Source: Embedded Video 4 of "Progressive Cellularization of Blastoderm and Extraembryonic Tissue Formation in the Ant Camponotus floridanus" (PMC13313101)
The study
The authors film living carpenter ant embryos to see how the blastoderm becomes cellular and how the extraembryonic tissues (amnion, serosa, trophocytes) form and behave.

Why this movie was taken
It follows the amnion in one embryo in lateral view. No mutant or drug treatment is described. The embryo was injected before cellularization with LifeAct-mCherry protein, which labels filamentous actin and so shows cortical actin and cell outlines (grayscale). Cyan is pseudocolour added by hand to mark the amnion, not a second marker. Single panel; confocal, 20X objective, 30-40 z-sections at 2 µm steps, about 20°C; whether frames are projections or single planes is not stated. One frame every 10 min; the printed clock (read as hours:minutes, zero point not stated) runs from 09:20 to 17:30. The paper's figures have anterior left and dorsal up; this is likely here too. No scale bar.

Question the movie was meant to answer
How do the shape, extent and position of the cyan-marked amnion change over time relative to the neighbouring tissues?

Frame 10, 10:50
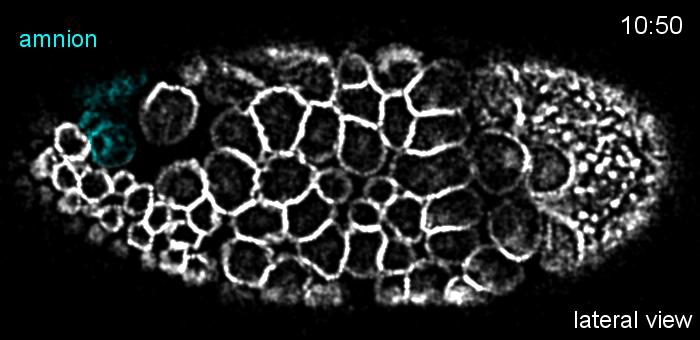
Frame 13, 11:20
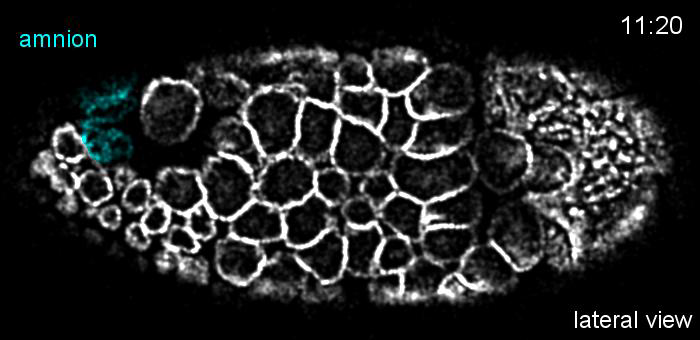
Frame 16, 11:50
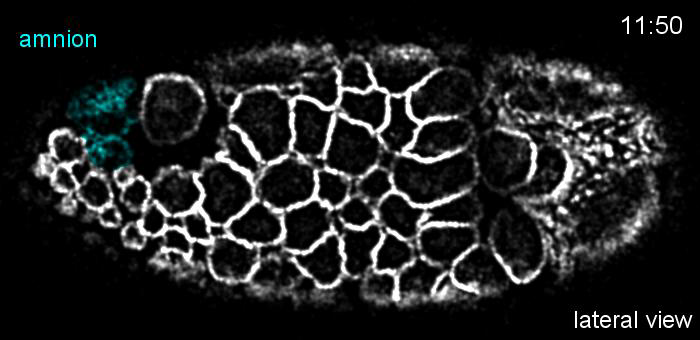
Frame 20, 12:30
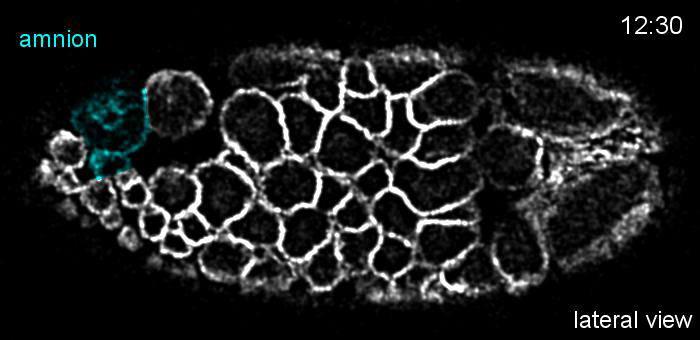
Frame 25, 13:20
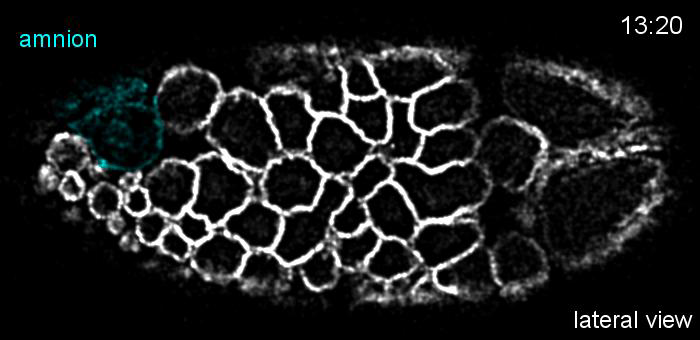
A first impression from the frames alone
Dense actin puncta are cleared as two giant compartments emerge, ventral first and dorsal second. Seen: puncta that rearrange every 10 min clear first from a ventral domain (about 11:30-11:50), then from a dorsal one (by 12:30). The survivors form a band that becomes a double line and then one border by 14:30. The notes and the wider movie place the two domains at the surface too. Inference: the puncta may be folded membrane or protrusions, a store of surface that is used up as very large units bulge and meet. The ventral-then-dorsal order suggests local triggering and not one global switch. Established: membrane folds and microvilli serve as a surface reserve during insect cellularization.

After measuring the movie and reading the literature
Actin specks fade as giant ant cells form
In two carpenter ant embryos, coarse actin specks fade from the belt of surface that will become the germline capsule as very large cells form there; what the specks are, and whether they supply membrane, is untested.

Two parts of the original reading do not stand as claims: ventral-before-dorsal clearing failed a window-size test, and the membrane-store idea could not be tested.

The puncta and their loss are real. They fill the region right of the trophocytes until about frame 11; two dark compartments then open, leaving a punctate band that becomes one border by frames 30-32. Trophocyte texture stays steady to frame 32. Their mean in the projection does drop by about 18%, so there is some dimming, too little to explain the loss.

The movie is the same recording as the lateral panel of Supporting File 3: 8 of 8 frames tested fit at one scale, position and 31-frame offset. It appears to be a shallow section through the side of the embryo. The supposed posterior surface is the belt between trophocytes and bacteriocytes, and the compartments are cells the paper colours as germline capsule. The paper reports that these large cells form where two cellularization fronts meet, and later fuse.

In the full-surface view, dome texture falls 68-75%, nearly as much as in the section (76-83%). Brightness falls less, so the black interiors owe something to the plane while the loss of puncta owes little. That domes bulge through the plane is inferred. A second embryo, seen ventrally, shows a 62% fall against 16% in its trophocytes, unevenly. Puncta loss is therefore seen in 2 of 2 embryos with this stage filmed, from one laboratory and one marker.

On order, small windows put ventral first by about three frames in both views; dome-sized windows put dorsal first by about two. A map shows dome interiors fading in overlapping windows, the seam between them later. Seam-last rests on one seam in one embryo, is partly circular, and is not evident in the ventral embryo.

Cause and mechanism are untested. LifeAct reports F-actin, not membrane. In fly cellularization, villous surface structures are lost as the surface flattens, and that needs endocytosis; actin-rich protrusions also deplete as syncytial furrows extend. The kind of event is known. What is left as new is its timing on the ant capsule belt. The source's Fig. 2 already shows granular belt and smooth giant cells, without describing the change in the text I read; Supporting Fig. S1 images were not opened.

Verdict: puncta loss confirmed, place corrected, order unsupported, mechanism open; modest interest.

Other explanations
(a) Membrane store consumed by bulging (first reader): plausible by analogy, untested; needs a membrane marker, surface area and full z-stack, none available. About 25% that puncta are mainly folded or villous membrane AND used up.
(b) Puncta unchanged but out of plane: rejected as sole cause (about 5%); the full-surface view loses 68-75% of texture.
(c) Bleaching or display: not enough. Trophocyte texture is steady to frame 32 in both views, though its mean drops about 18% in the projection; belt loss is larger and the seam stays bright while domes fade.
(d) Local trigger, ventral before dorsal: not supported. For it: ventral leads by about 3 frames in small windows in both views. Against: dome-sized windows reverse it and the map shows overlapping dome times. One embryo, so open rather than disproved.
(e) Puncta swept into the seam without loss: at most partial. Band mean in the section rises from about 85-95 to 104-114, but belt signal relative to trophocytes falls to about half.
(f) Vesicles or yolk-associated actin: not excluded, about 10%.

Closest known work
Nearest opened, same event: PMC13313101 (source; opened). Same recording and cells, giant capsule cells reported and figured; fate of puncta not described in what was read.
Nearest opened, same kind of process: PMC3753550 (Fabrowski 2013; passages opened). In Drosophila cellularization the villous apical surface flattens, requiring dynamin-driven endocytosis. Same: surface structures lost during cellularization. Differs: fly, membrane marker, about 6,000 small cells within an hour; mechanism tested there, not here.
PMC12839969 (passages opened): actin-rich villous protrusions deplete as furrows extend in syncytial Drosophila; cyclic, per nucleus.
Abstract only: PMC8410080 (actin caps expand into dome-like compartments); PMC7156592 (membrane supply in Dictyostelium; unfolding not required).
Left as new: timing of puncta loss on the ant capsule belt, in 2 embryos. Fly surface-reservoir papers recalled from memory were not found in the searches.

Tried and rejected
Ventral-first order: depends on window size. Pure plane exit: rejected by the full-surface view. Bleaching: real but too small. Fast puncta turnover: no clear difference from neighbours. Repeated frames: none flagged. First registration run gave no output; the second stopped at the edge of its scale grid and gave a wrong offset of about 35, corrected to 31. Map windows at belt edges are noisy (late/early ratios up to 1.3 in the ventral movie) and were not used. Earlier draft said the slice makes the lower cell seem first; withdrawn, since small windows give the same order in the projection.

